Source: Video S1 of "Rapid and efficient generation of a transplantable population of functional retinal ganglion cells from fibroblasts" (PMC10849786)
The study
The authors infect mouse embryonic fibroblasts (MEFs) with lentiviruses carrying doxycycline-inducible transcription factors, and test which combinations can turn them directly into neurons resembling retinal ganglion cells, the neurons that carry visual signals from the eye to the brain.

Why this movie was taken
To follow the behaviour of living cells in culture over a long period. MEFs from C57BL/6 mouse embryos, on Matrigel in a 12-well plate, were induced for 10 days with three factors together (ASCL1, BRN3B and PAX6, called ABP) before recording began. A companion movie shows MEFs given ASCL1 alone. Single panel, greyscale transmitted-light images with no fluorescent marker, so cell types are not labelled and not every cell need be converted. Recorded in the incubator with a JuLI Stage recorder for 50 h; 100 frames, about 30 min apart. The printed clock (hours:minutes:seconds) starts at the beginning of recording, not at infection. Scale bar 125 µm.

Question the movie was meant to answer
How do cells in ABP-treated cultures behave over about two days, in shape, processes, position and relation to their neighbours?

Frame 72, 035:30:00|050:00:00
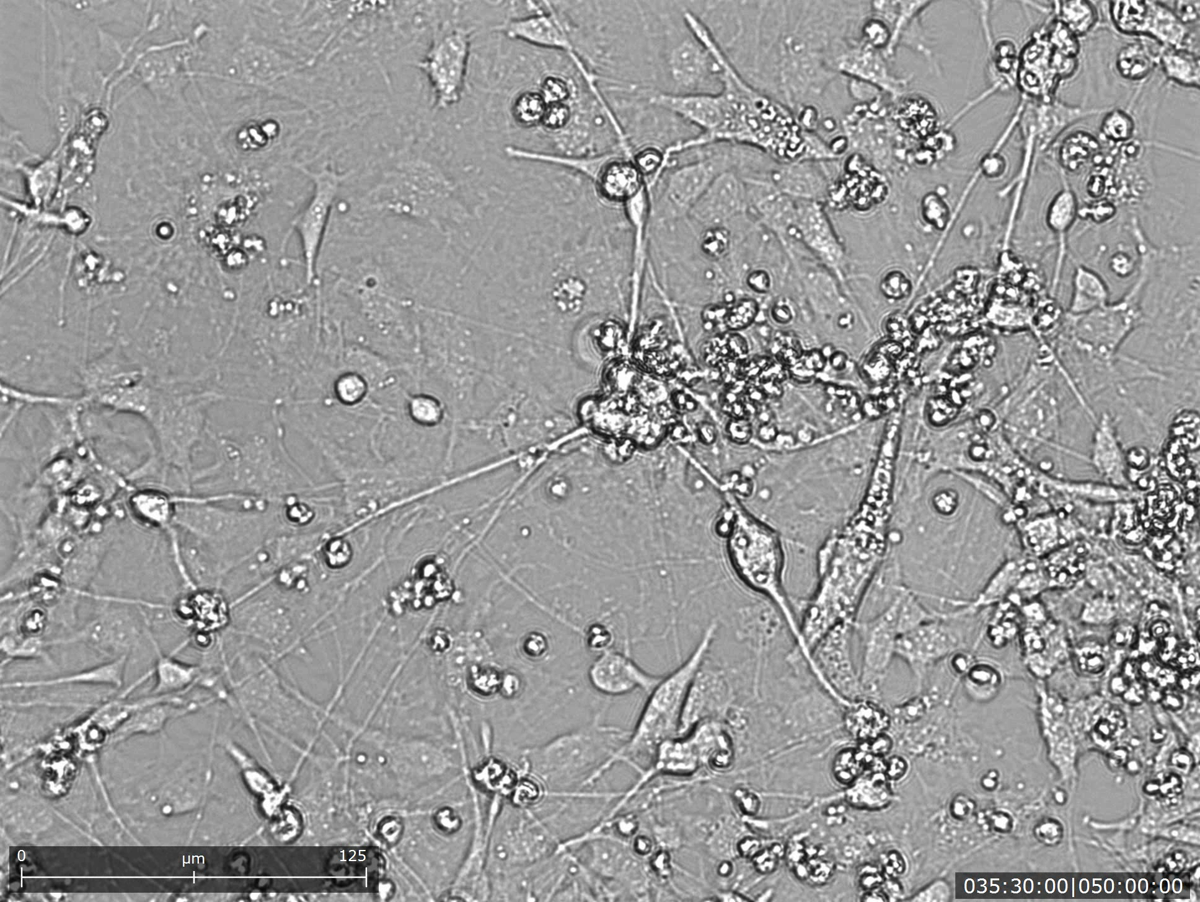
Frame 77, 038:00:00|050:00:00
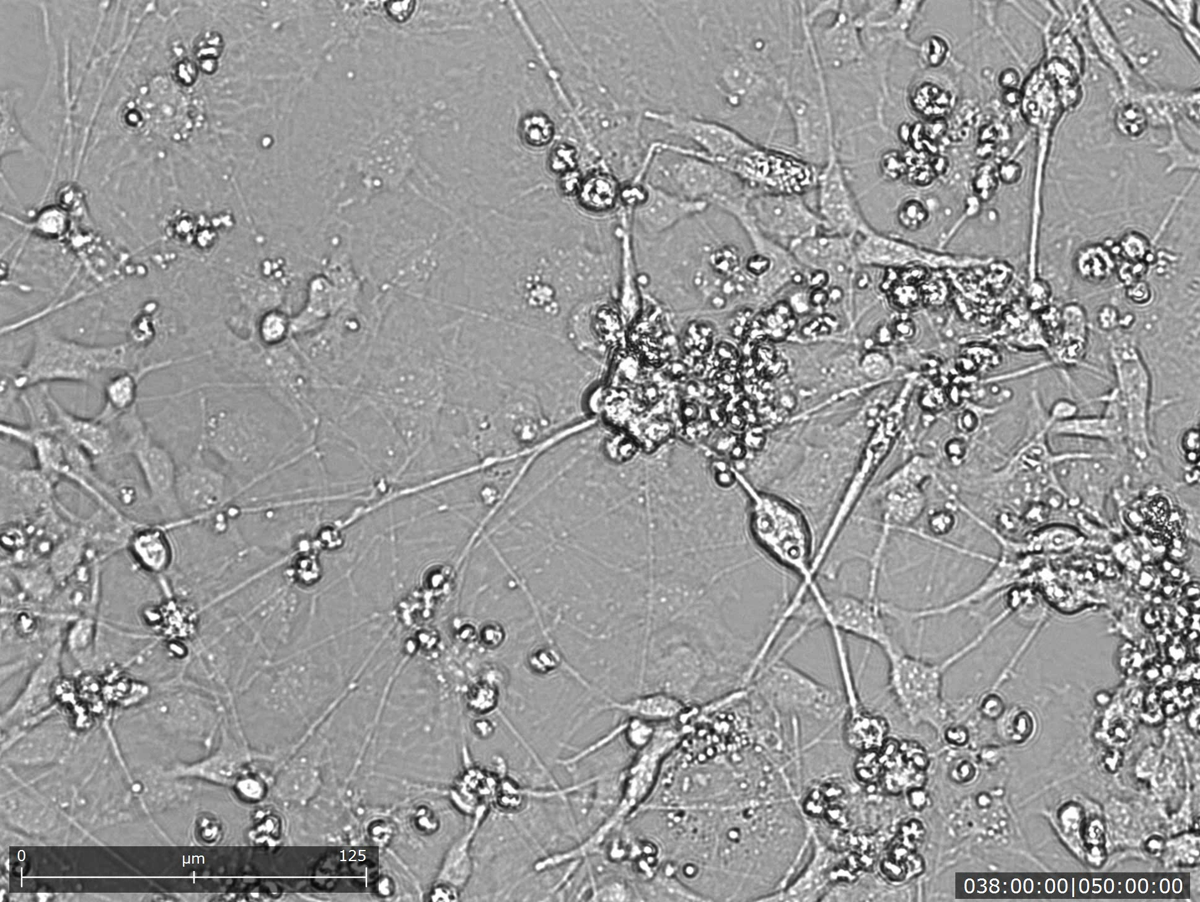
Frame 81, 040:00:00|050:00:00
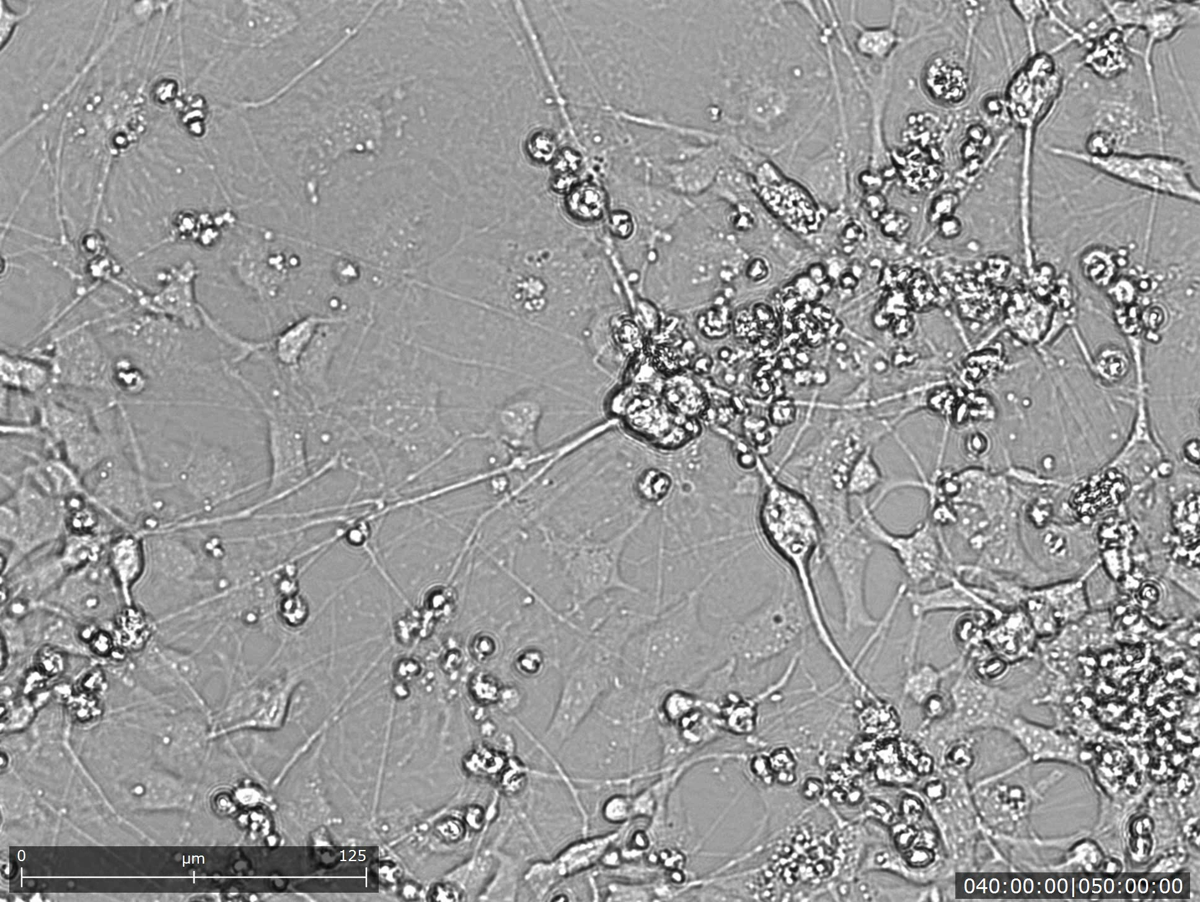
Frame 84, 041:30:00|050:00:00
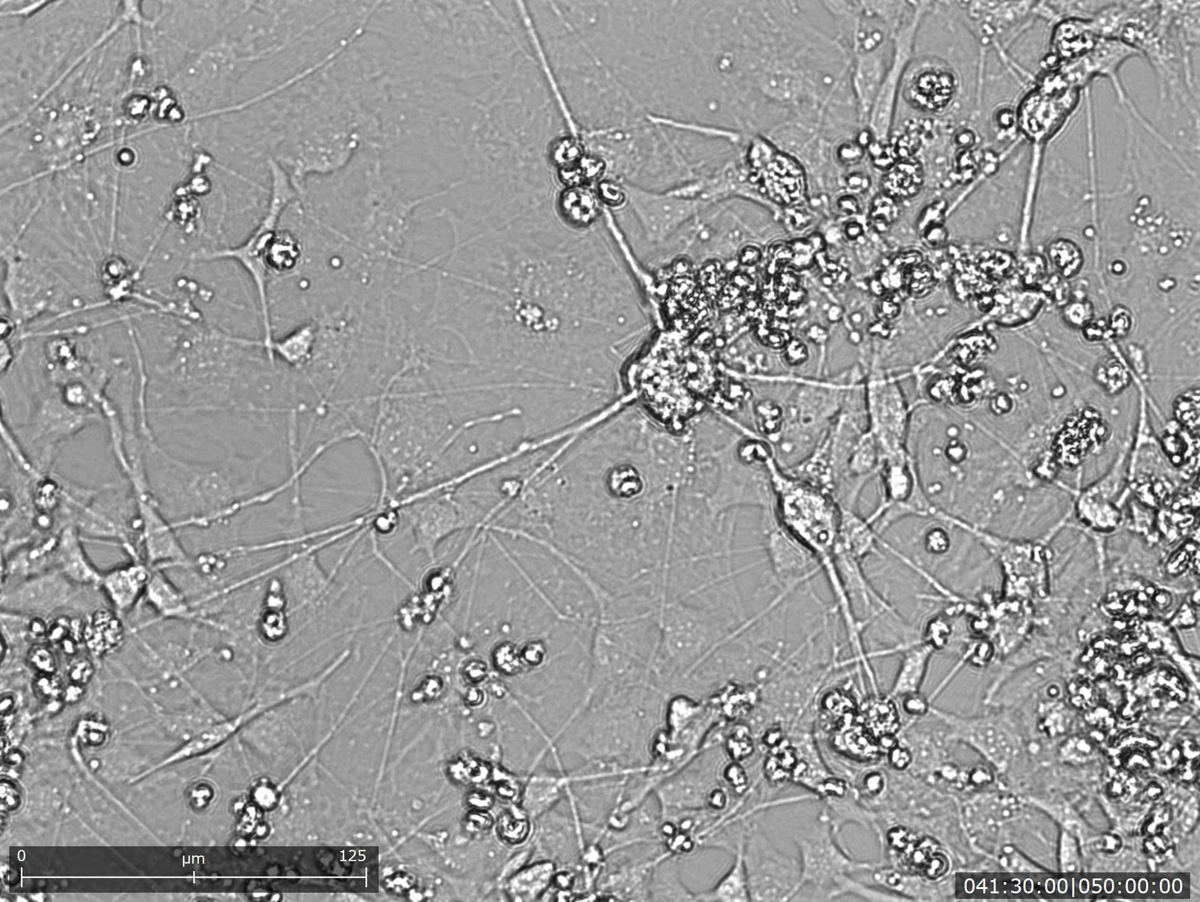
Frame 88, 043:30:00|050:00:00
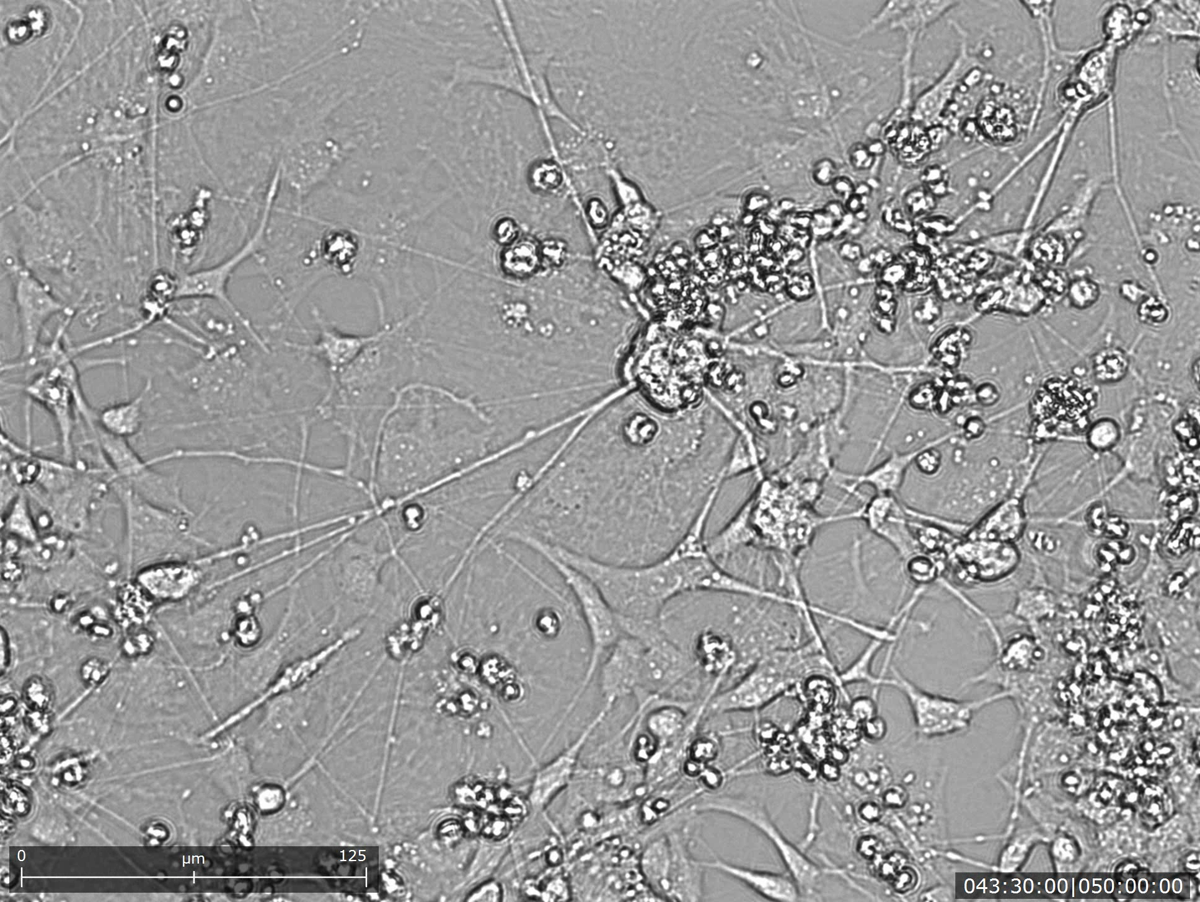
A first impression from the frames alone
Spheres on the right cable suggest it lengthens almost entirely on the ball's side. A small sphere or pair sits on the ball's shoulder at 35:30. It stays near the central mass as the ball recedes. By eye from the contact sheets, sphere-to-ball-centre distance is about 15 µm at 35:30, 28 µm at 40:00, 44 µm at 45:00, 53 µm at 47:00 and 66 µm at 49:30. The mass-to-sphere stretch stays roughly 20-35 µm with no comparable trend. Uniform elastic stretch should lengthen both parts in proportion. Growth or payout of process at the ball, or the soma sliding back along a fixed process, would fit better. This natural marker bears on the summary's open question about how cables lengthen while staying straight. The alternative is that the spheres slide along the cable toward the mass or are stuck to the Matrigel below.

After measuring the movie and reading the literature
Cell body shuttles between two clumps
In one cell in one movie, a cable that seems to lengthen on its ball-shaped cell's side does so because the cell body moves between two clumps that stay the same distance apart, and the small sphere used as a marker is not securely fixed to the cable.

Two tests that this finding needs did not succeed. The sphere had to be one object fixed to the cable; it lies off the cable at f88 and on the other side at f89. It also had to be compared with the Matrigel beneath; registration to the substrate failed. So where the cable itself gains material is not established.

The first reader's sphere-to-ball distances are right: 12 µm at f71 to 70 µm at f100, repeatable to about 2 µm. Mass-to-sphere is not flat throughout. It halves in f71-77 and stays near 20 µm afterwards. That reading is rough (SD 4.2 µm between readings). In f89-100 the ball side grows at 6.2-6.6 µm/h and the mass side at 0.3-0.8. Even stretch misses by 10 µm in the first reading but only about 5 µm in the second, so it is disfavoured rather than excluded.

The first reader left out the far side. The ball has a second arm to a lower clump. As the upper side lengthens, the ball-to-clump distance shrinks at about 8 µm/h. About 14.5 h earlier, in f60-71, the ball moved the other way: the upper side shortened by 5-6 µm/h and the lower lengthened by about 4. The two sides together remain 113-134 µm, varying but without steady growth. What is seen, in 1 of 1 measured cell and in both runs, is a cell body moving between two clumps that stay about the same distance apart. The apparent lengthening is mainly that.

This reciprocity does not prove the process stood still; anything moving between two fixed ends would give it. Sliding along a standing process is my preferred mechanism (about 0.5). Laying process behind while absorbing it in front gives the same lengths, and the lower arm does turn into a fan of thin fibres from f92. Pull from the clump or crowding by passing cells in f85-94 is also possible. With no label, either arm may contain other cells' neurites.

By eye, at least three other cell bodies move along cables in this movie, none seen to reverse. The ASCL1 movie offered no matching geometry in the frames viewed.

The paper reports migration and clustering, and its Fig 2K-P shows this field only to 27 h. Movement of cell bodies on tensed neurites between clusters is known (PMC3222678), as is somal translocation. What is left is one reversing cell: ordinary in kind. A clean test would label single cells sparsely, mark the nucleus, and photobleach stripes on both arms.

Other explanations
Trailing process paid out behind the ball while the arm ahead is absorbed. FOR: sphere-ball grows, mass-sphere changes little, the lower arm is remodelled from f92. AGAINST: nothing decisive; identical in lengths to sliding and not separable without marks on the process. About 0.25. Net growth of the whole span is not supported: the sum slope is -1.25 (SE 1.2) µm/h in f89-100.

Ball pulled or pushed by the lower clump or by passing cells. FOR: other cells surround the ball in f85-94, when its direction turns. AGAINST: mass-to-clump distance changes little, though a pull need not change it. About 0.15; it could also be the force behind sliding.

Stretch of the upper cable as the ball moves. AGAINST: in both readings the ball side grows by a larger factor (about 1.8 against 1.04 in the first, about 1.7 against 1.3 in the second). FOR: the second reading leaves only about 5 µm between prediction and observation, and the sphere may have slipped. Not firmly excluded; about 0.1.

Sphere sliding or re-attaching. Likely for f71-77 (moves 21 µm closer to the mass while the ball moves about 5) and seen at f87-89. It spoils the marker but does not explain the ball's motion. A fixed point on the Matrigel under the sphere is not excluded.

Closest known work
Nearest opened: PMC3222678. Cultured neurons; soma migration correlates with fasciculated, straight neurites between clusters, read as under tension. Same: cell bodies moving on straight cables between clusters. Different: clusters are drawn together; no reversal or cable marker in the passages read. What is left as new is only one induced cell reversing between two clumps.

PMC11790904 (opened): somal translocation after leading-process extension in olfactory interneurons; their process ends in a growth cone, not a second clump.

PMC4245908 (opened): GnRH neurons migrating along axons in nasal explants; microtubule movement tracks the soma's speed and direction and reverses when migration stalls.

PMC5544698 (opened): docked mitochondria and phase-dense material as markers of axon elongation; its introduction cites beads bound to the axon. Same marker logic, but growth cones rather than a moving soma.

PMC3062553, PMC3904877, PMC2131750: search abstracts only; somal translocation in other neurons.

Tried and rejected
Stage drift by phase correlation: image halves disagreed. Block-voting registration: a synthetic shift was recovered exactly, but real frames had only 4-22 agreeing blocks of 35-85, so the substrate test could not be made. A bead near the ball in f96-100 appears too late to test proportional stretch. The second sphere cluster leaves the cable after about f83. A check's error intervals assumed too small an error for the mass edge; replaced by the second reading's scatter. The -0.95 correlation was dropped as evidence, since fixed end points force it.

